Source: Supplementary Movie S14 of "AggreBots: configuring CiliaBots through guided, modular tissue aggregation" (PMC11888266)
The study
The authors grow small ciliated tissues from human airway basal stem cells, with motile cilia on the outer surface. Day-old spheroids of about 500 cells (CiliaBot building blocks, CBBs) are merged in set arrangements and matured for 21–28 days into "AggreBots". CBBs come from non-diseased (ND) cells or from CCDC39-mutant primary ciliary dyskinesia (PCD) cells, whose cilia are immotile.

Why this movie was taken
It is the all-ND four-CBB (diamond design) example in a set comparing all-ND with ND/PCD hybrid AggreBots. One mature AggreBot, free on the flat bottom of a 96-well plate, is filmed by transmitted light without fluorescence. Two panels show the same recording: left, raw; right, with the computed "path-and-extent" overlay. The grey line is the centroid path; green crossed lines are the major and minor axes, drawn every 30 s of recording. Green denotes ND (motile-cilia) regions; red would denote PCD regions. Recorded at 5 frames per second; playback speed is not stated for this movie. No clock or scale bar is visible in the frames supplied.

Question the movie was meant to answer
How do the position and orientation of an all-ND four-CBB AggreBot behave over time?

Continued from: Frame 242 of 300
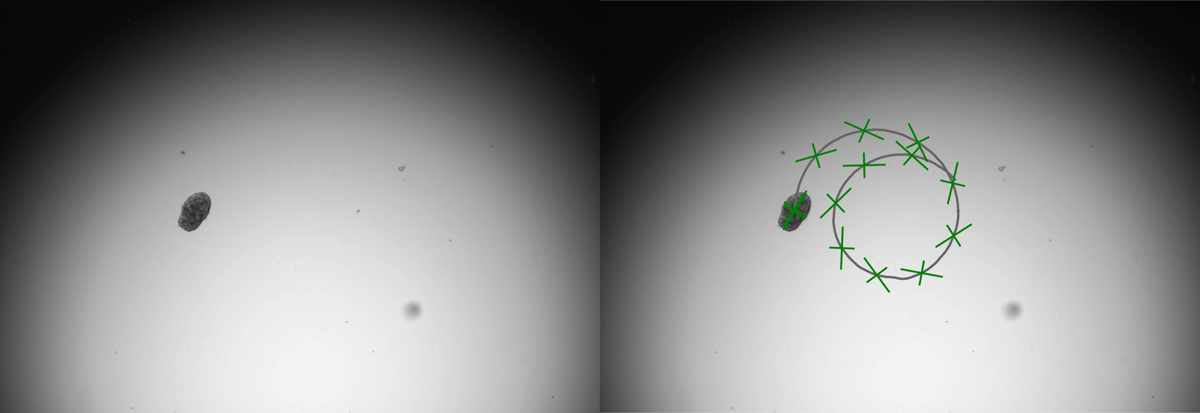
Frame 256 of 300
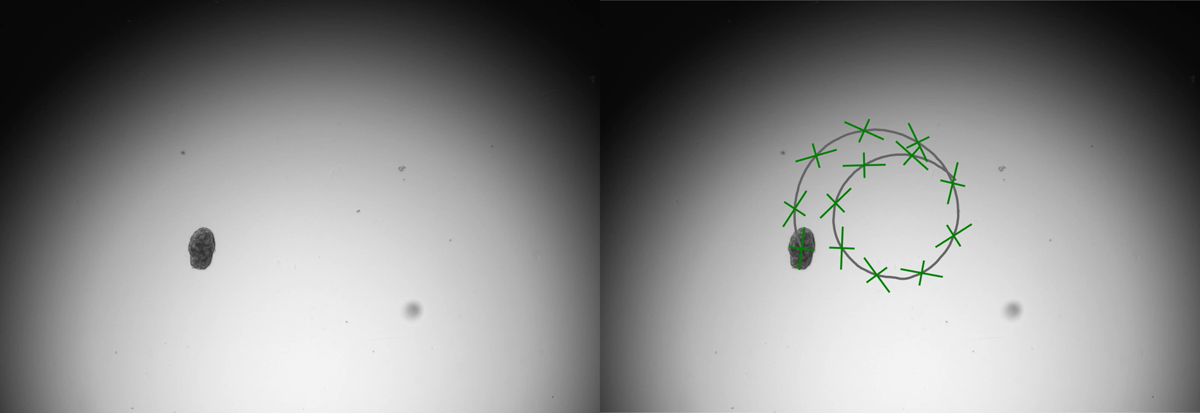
The AggreBot's cilia sustain the extra push into the returning side of its second loop, while the body turns more slowly. The tissue covers about 0.9 body lengths at an even pace and rotates a further 24° or so counterclockwise. Its narrower end leads, and its heading bends inward with the body, about 30–32° inside the long axis. It swims nearly 20% faster than on the corresponding stretch of the first loop and turns roughly 10–20% more slowly, so both changes widen the curve.

The excess speed has lasted through about a quarter-turn of heading since the crest. That favours a change in ciliary thrust over a drift of the medium that helped only the outward leg. Lower floor drag alone would be expected to speed turning too, unless the torque itself depends on cilia near the floor; a shift in the balance or alignment of beating fits more simply. Pace may have eased slightly from the last timed step, but too little to be sure, and a drift oblique to both legs is still possible. The coming leg back across the well, heading almost opposite to the crest, is the better test. Settled specks stay still, and the outline shows no rolling, so probably the same ciliated surface still faces the floor.

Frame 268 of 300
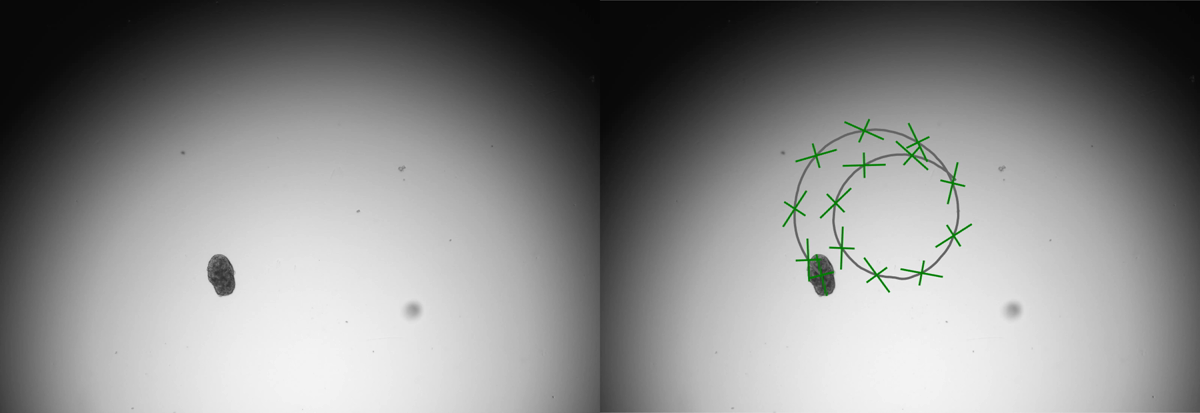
The AggreBot's cilia keep driving the tissue inward along the far-side approach, with the extra push of the second loop intact. It covers about 0.75 body lengths at an even pace and rotates a further 21–22° counterclockwise, again more slowly than on the first pass, with the narrower end leading and its heading roughly 32° inside the long axis. The newest timed step is about 7% shorter than the one before, yet about 17% longer than on the matching stretch of the first loop, and the pace within this interval has not fallen further.

On the first pass, too, the steps were shrinking around this heading. A repeat would point to something in the surroundings, such as a weak drift or uneven floor drag, acting on top of steady ciliary propulsion; one shorter step is not enough to show it. Drift alone explains the higher speed poorly, because both legs so far are faster. The path now lies about 0.75 body lengths outside the first pass, and the notched outline shows no rolling.

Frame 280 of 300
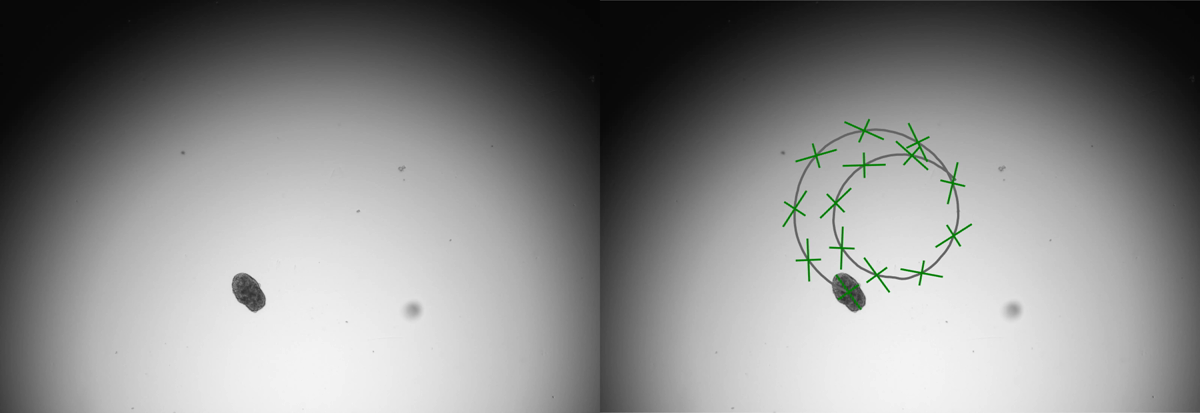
The AggreBot's cilia keep their extra push as the tissue starts the leg back across the well, which is the test proposed earlier. The body covers about 0.75 body lengths and rotates a further 22–23° counterclockwise, matching the previous interval. Its narrower end leads, with the heading about 33° inside the long axis.

The tissue now travels almost opposite to its heading just before the crest, yet is 20% or more faster than on the matching stretch of the first loop. A steady drift that sped up the outward leg should have slowed this one, so a lasting rise in net ciliary thrust, or lower floor drag, is the better explanation. The body has already covered about as much ground since its last axis mark as the previous step, so the pace is holding.

Its path nevertheless closes to about 0.6 body lengths outside the first loop, because the wider circle has its centre shifted by about half a body length. The inner-flank bump persists, with no sign of rolling.

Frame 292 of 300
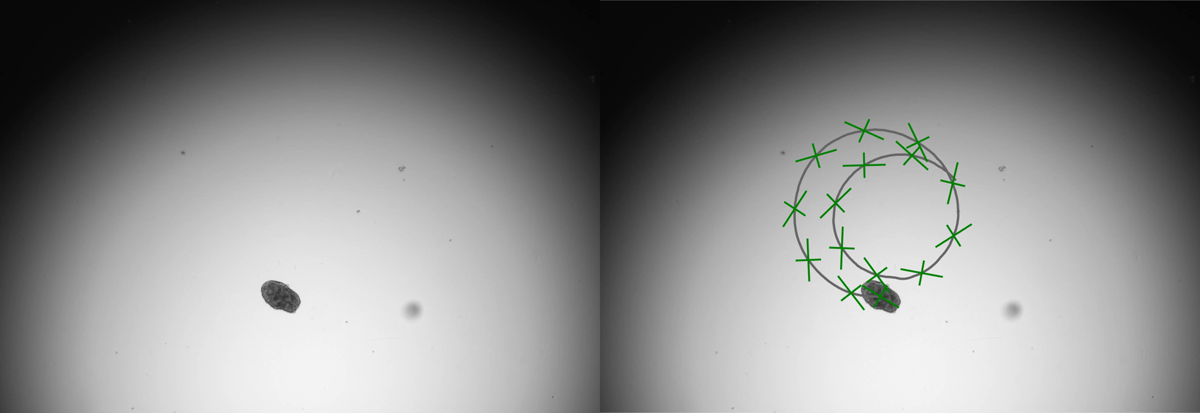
The AggreBot's cilia keep up the stronger push as the tissue swims back across the well, so the second loop's extra speed survives the opposite heading. It covers about 0.75 body lengths at an even pace and rotates roughly 23° counterclockwise, narrower end leading and heading about 35° inside the long axis.

The fourteenth axis mark, at 420 s, is slightly farther from its neighbour than the previous pair and about 20% farther than on the matching stretch of the first loop. The clear slowdown here on the first pass has therefore not recurred, which weakens a fixed local cause such as rough floor. The slip angle, however, has widened again from about 28° at the crest to 35°, as it did on this side of the first loop. A weak steady drift, added to a net thrust that has risen relative to torque, would give both results; a change in floor drag is also possible, and this view cannot separate them.

The path has closed to about half a body length outside the first loop. The outer-flank notch and inner-flank bump still turn with the body, without rolling.

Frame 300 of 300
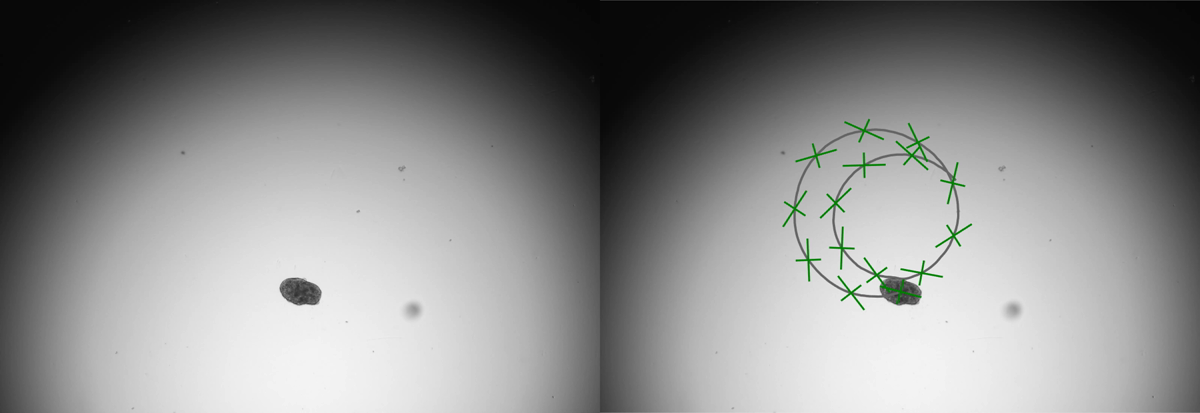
The AggreBot's cilia are still propelling and turning it as the recording ends, with no clear sign of fatigue. It covers about half a body length and rotates roughly 15° counterclockwise, close to the recent per-frame rates. Its narrower end leads, and its heading stays some 30–35° inside the long axis. Its path has closed to about a third of a body length outside the first loop.

Over the movie, about 450 s, this all-ND tissue makes about 1.7 turns in one direction, on loops roughly three and then nearly four body lengths across. Heading follows orientation to within about 6° either way, so the propulsive bias is most likely built into ciliary coverage, beat direction and body shape. Motile cilia on every building block therefore do not guarantee straight swimming. The second loop is faster by about 15% and its turning slower by nearly 10%, so the thrust-to-torque balance has shifted modestly, or floor contact has changed. A slight change of slip angle with heading, similar on both loops, leaves room for a weak drift as well.

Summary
This AggreBot is an outward-facing airway epithelium whose multiciliated cells push on the surrounding fluid. Dynein-driven ciliary beating is known from other work; here it is inferred from sustained swimming with no visible change in body shape. In a companion film (Movie S6) a PCD UniBot stays in place, as expected if movement needs motile cilia. Frames are 1.5 s apart, so the film spans roughly 450 s.

From the start the tissue swims and turns counterclockwise together, at about 1.35° per second. It moves narrower end first, with its heading about 28–40° inside the long axis. Its pace sinks gradually to about 12% below the opening value near 120–150 s while turning is unchanged, which tightens the path, then recovers from about 180 s. At 155–175 s the tissue slips briefly sideways, leaving a small kink, without any change in rotation. By 240 s it is back near its starting position, about 22° short of a full turn, after a loop three body lengths across. From then on it swims about 15% faster than its first-loop average and turns nearly 10% more slowly, so the second loop widens to nearly four body lengths and is unfinished at the end. Most of the thrust and torque appears fixed to the body, with their balance, or floor contact, changing.

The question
The movie answers clearly for this individual: position follows repeated counterclockwise arcs, and orientation rotates with heading, for about 1.7 turns in total. Frame 92 shows the first half-loop, frames 141–166 show its closure, and frames 204–300 show the wider second loop. Motile cilia on all four building blocks therefore did not give straight swimming or cancel the net torque.

It answers only partly for all-ND diamonds as a class, because one tissue cannot show whether radius or turning direction is typical; another four-CBB AggreBot (Movie S4) circles the opposite way. It cannot explain the turn, since the cilia are unresolved, or show how PCD regions alter motion, since no hybrid is included.

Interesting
1. Travel stays oblique to the long axis, always toward the inside of the turn. Ciliary coverage or beat direction is probably uneven, or the underside contributes. In related airway biobots, circling goes with less bilateral symmetry of cilia about the movement axis (PMC10811512). The offset is well supported; its cause here is not. Map cilia and surface flow with live labelling and beads, then flip the same tissue over.

2. Speed rises while turning slows. A body-fixed push that grows by about a quarter over the film, plus a steady drift of about 7% of swimming speed, accounts well for the early dip, the later rise and the slip angle that varies with heading. I am moderately confident of the rise, since it persists at opposite headings, and less so of the drift. Faint specks, probably suspended, do creep slowly through the well, but not in the direction of the fitted drift. Record beat frequency, height above the floor and bead motion over longer runs.

3. The tissue probably carried a speck. It meets the inner flank near 146 s, its original site is later empty, and a similar speck emerges from the rear of the outer flank near 233 s, about 2.2 body lengths away, at a spot that was empty before. It probably travelled beneath or over the body; mucus or cilia might hold it. Transport is likely; the mechanism is a guess. The flank bump was present from the first frame, so it is not the speck. The pace dipped before contact, so the speck did not start the dip, but the sideways slip follows contact by 10–25 s and may reflect it. Repeat with labelled beads, with and without mucus removal.

